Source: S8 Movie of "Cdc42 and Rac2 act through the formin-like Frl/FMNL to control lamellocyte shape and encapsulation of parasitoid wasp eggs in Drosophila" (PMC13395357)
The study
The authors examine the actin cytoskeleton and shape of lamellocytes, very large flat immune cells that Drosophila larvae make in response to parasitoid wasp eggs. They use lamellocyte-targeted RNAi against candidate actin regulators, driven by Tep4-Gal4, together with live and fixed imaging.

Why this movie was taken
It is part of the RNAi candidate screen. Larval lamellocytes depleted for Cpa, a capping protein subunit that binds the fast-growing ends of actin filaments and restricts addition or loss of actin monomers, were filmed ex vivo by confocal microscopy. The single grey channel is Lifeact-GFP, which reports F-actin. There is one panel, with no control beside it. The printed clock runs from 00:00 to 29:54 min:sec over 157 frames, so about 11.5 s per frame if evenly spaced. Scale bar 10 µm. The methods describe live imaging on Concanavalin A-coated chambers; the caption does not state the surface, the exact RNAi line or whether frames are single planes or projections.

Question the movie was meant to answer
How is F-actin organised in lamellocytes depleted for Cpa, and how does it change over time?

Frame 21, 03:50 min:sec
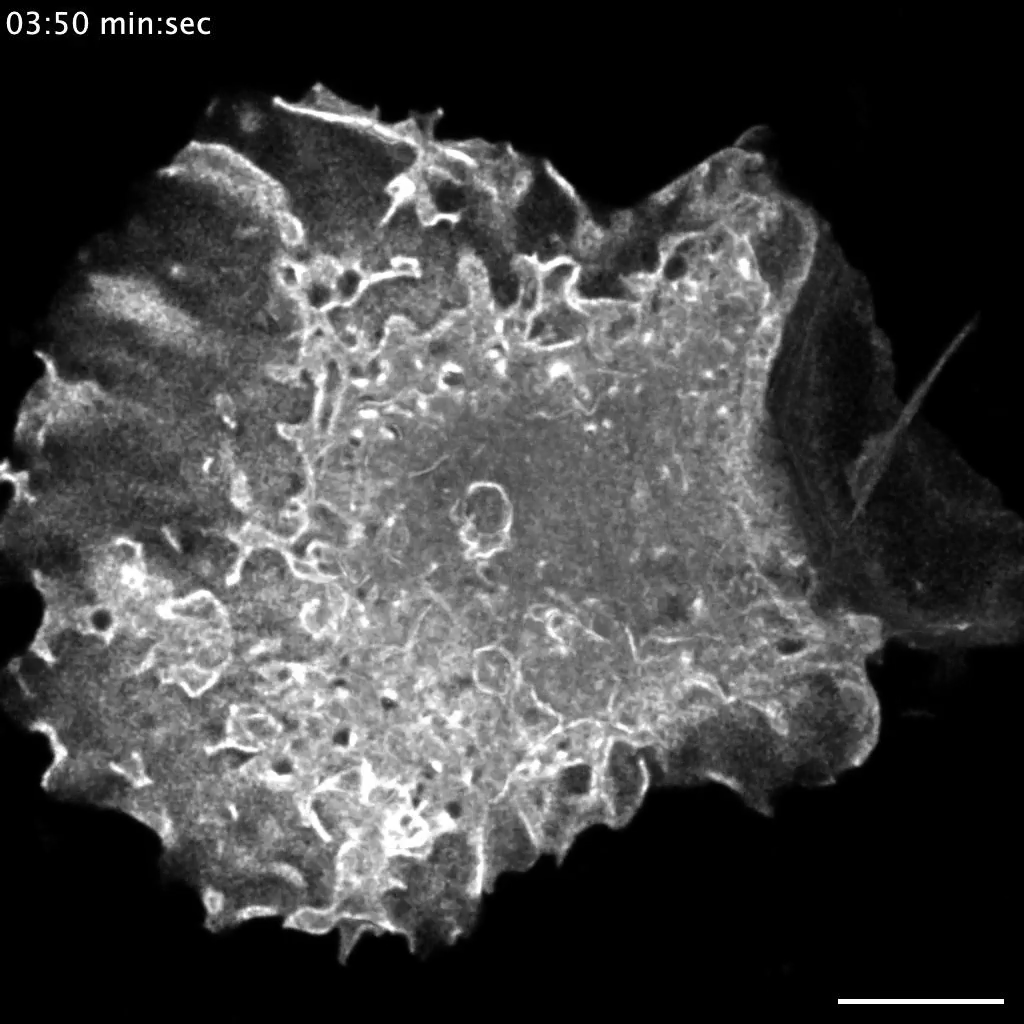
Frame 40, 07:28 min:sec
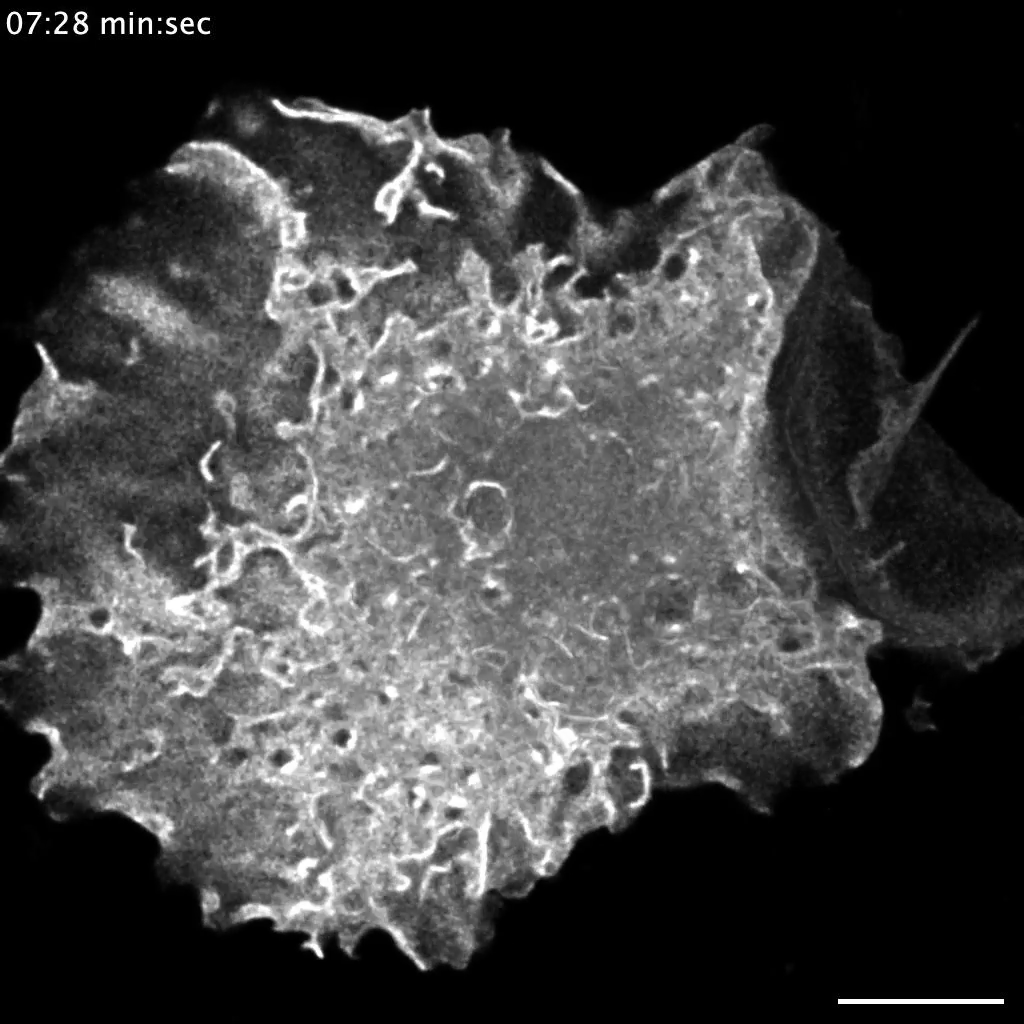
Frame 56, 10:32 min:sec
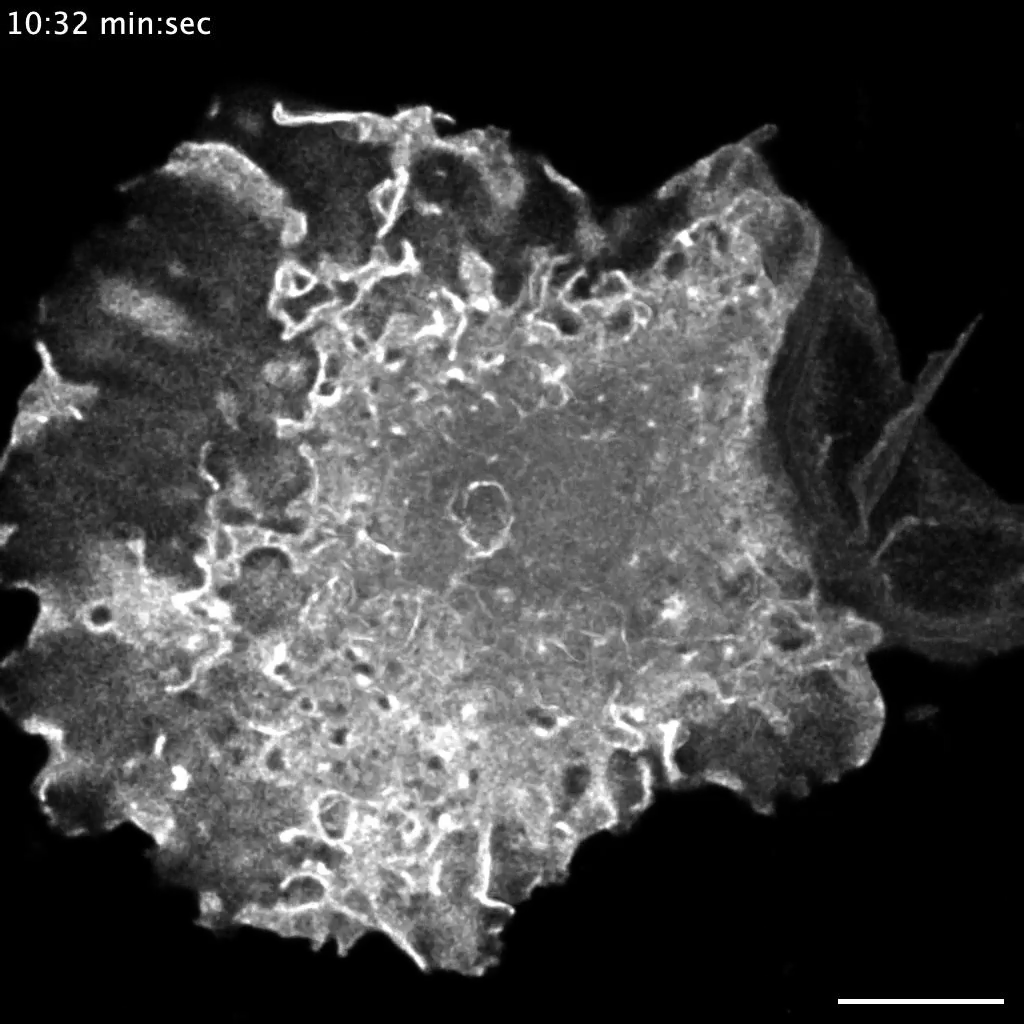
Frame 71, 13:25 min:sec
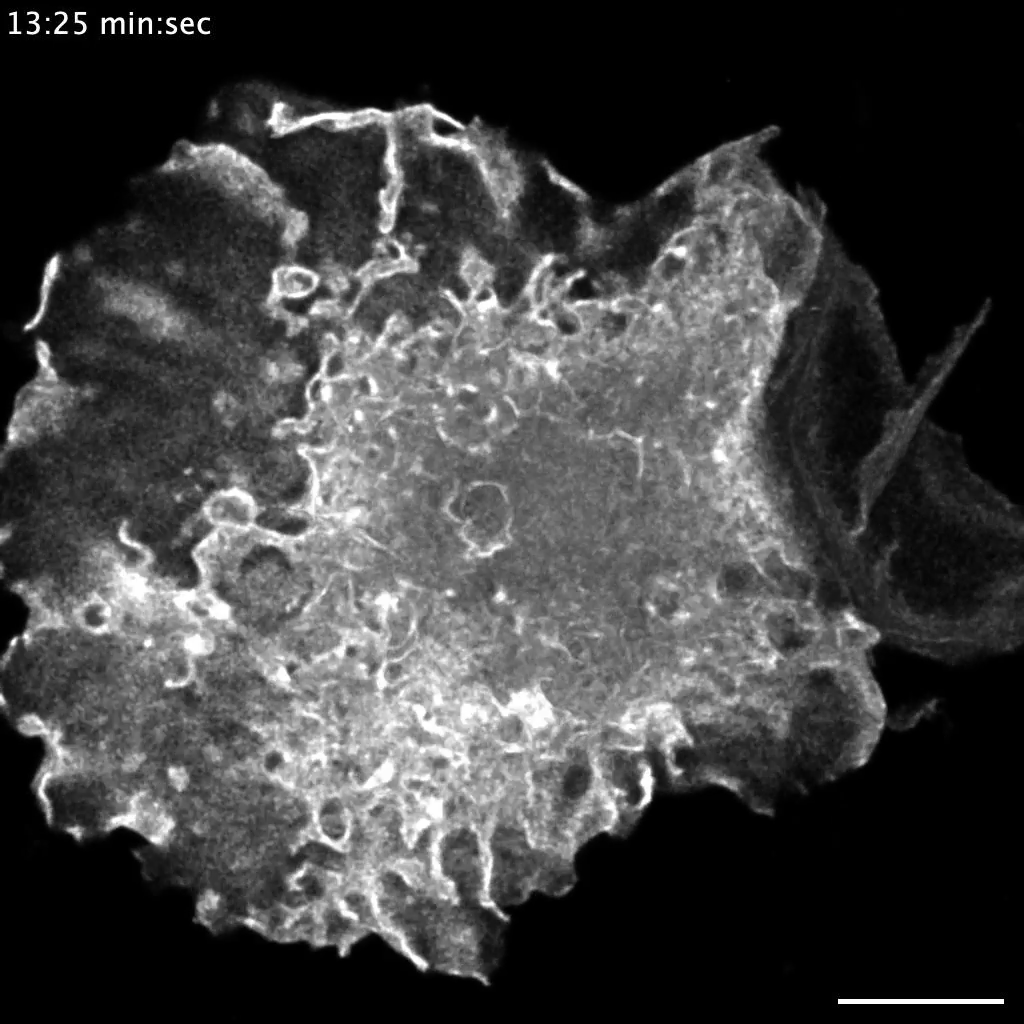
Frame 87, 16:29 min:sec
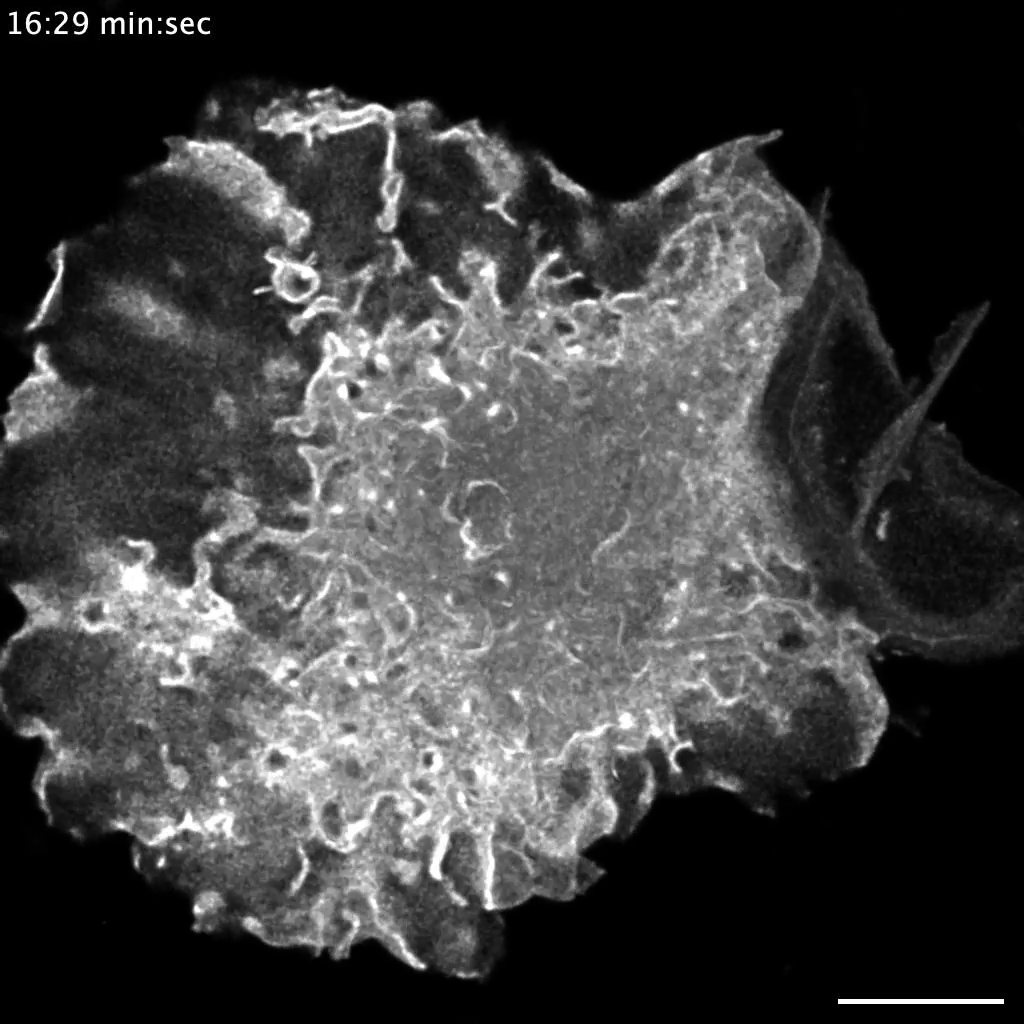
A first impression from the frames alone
A round, sharply bounded, actin-lower disc of about 4–5 µm persists beneath a bright arch and changes its internal pattern. Seen: from about 03:50 a rounded patch of lower actin lies under a bright arch. By 10:09–13:36 it is a nearly circular disc with a sharp dark crescent just inside its upper rim. Around 15:20–17:49 its interior shows a partly concentric pattern. By about 23:00 it is dimmer and opens toward the thin sheet. It lasts far longer than the bundles bordering it. Inference: a dome-shaped organelle or vacuole under the cortex, internalised material, or a cortical domain where the network is cleared. The dark crescent suggests an actin-excluding edge rather than simple thinning. It may be a larger relative of the central ring, or an intermediate step by which actin-rich cortex becomes actin-poor sheet.

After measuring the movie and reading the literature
A round actin-poor patch beside shifting actin ruffles
In the one filmed fly immune cell lacking an actin-capping protein, one round patch of reduced actin, about 5 micrometres wide, stayed at one spot for most of 20 minutes and then merged with the thin outer sheet; whether it is a vesicle or a patch of cell surface losing its actin cannot be told from this movie.

What the disc is cannot be decided here: there is one disc, one cell and one Cpa-depletion movie, with no depth series, membrane marker or second example.

What is seen holds up. At the inner border of the bundle-rich cortex, a round region about 5 µm across carries less Lifeact signal than its surroundings and is capped by a bright arch. The arch and a faint dark inner rim are visible by frame 12, and a weak round outline can be fitted even in frames 1-10. From frame 1 to 65 the crescent inside the arch falls from 146 to 65 grey levels while the arch stays bright; the crescent then holds its place as the arch thins and lifts. By frame 121 the disc has dimmed to 79 and opened to the sheet. It persists longer than seven hand-picked patches, narrowly in one case, and less than the central ring. Splices, flicker and saturation do not explain it.

Round dark discs also appear by eye in 4 of 5 other movies, none Cpa-depleted. Thus such discs do not require Cpa loss. In the 2 measured, the disc is darkest in the middle; here it is darkest at one rim and brighter in the middle. That, with the gradual darkening and final opening, fits a ruffle-bounded cortical patch losing actin. Against that reading stand the early outline, the fixed position, a minimum darker than both sampled sheet areas and the small holes, and the lack of correlation between short-term disc and sheet changes. These fit a vesicle or vacuole partly covered by cortex about as well. I put the two at about 45% each. The disc is also not the most circular dark area in its own cell: it ranks 3rd to 14th of roughly 250 candidates.

The authors already point, in this movie's caption, to "dynamic ring-like F-actin accumulation around vesicular structures", and they report similar vesicles and circular ruffles in control cells. Fig 3 counts dorsal ruffles after Cpa depletion without describing this disc. The reviewer responses returned no text. The nearest other opened paper, PMC7349765, shows actin around vacuoles in venom-treated plasmatocytes. What remains new is small: one disc with a dark inner crescent and a late merger. Cause, mechanism and any role in making the thin sheet are untested.

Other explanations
1. Vesicle, vacuole or macropinosome-like compartment in or under the cortex: about 45%, effectively tied. FOR: S3 has a round dark disc about 7 µm wide, seen over many sampled frames, with a bright internal spot at times; S4 has one about 4 µm wide (rotated 3D view, so approximate) with a brighter arc on one side; authors call such objects vesicles or vesicular structures; round outline, fixed position and very dark rim. AGAINST: both measured control discs are darkest in the middle, interior about 0.54 (S3) and 0.34 (S4) of surround, whereas this one is brighter in the middle; it fades into the sheet. Overlying cortex could fill the centre, untested.
2. Out-of-focus fold or fixed object beneath the cell: about 7%. FOR: fixed position, early weak outline. AGAINST: gradual darkening, late loss. Not excluded without z.
3. Unrelated bundles outlining successive patches: about 3%. AGAINST: crescent position and persistence. FOR: the right-hand border is formed by different bundles over time.
Splice, flicker or saturation artefact: unlikely.

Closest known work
Nearest opened: PMC13395357 itself (text by keyword, Figs 1-3). Same: cell type, reporter, this very movie, F-actin rings around vesicular structures. Left as new: only the single disc's dark inner crescent with a brighter middle and its later merger with the sheet, n = 1.
PMC7349765 (opened, vacuole passages): wasp venom gathers actin around internal vacuoles in plasmatocytes; same: actin-bordered vacuoles; differs: cell type and trigger.
PMC5481797 (not opened, search abstract only): circular dorsal ruffles as propagating actin fronts; this disc stays in place.
PMC8590015 (not opened, search abstract only): actin reorganisation around new macropinosomes; other system.

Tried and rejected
Uniqueness: rejected; the disc ranks 3rd to 14th of about 240-265 circular candidates. Coupling to sheet dimming: both fall overall, but 10-frame changes do not correlate (r = -0.03). Simple sheet-like thinning: weakened, since the disc minimum is below the sampled sheet. Match to control vesicles: similar size and outline, opposite radial profile in 2 of 2 measured. Larger relative of the central ring: not supported; the ring is a closed bright loop with higher persistence.

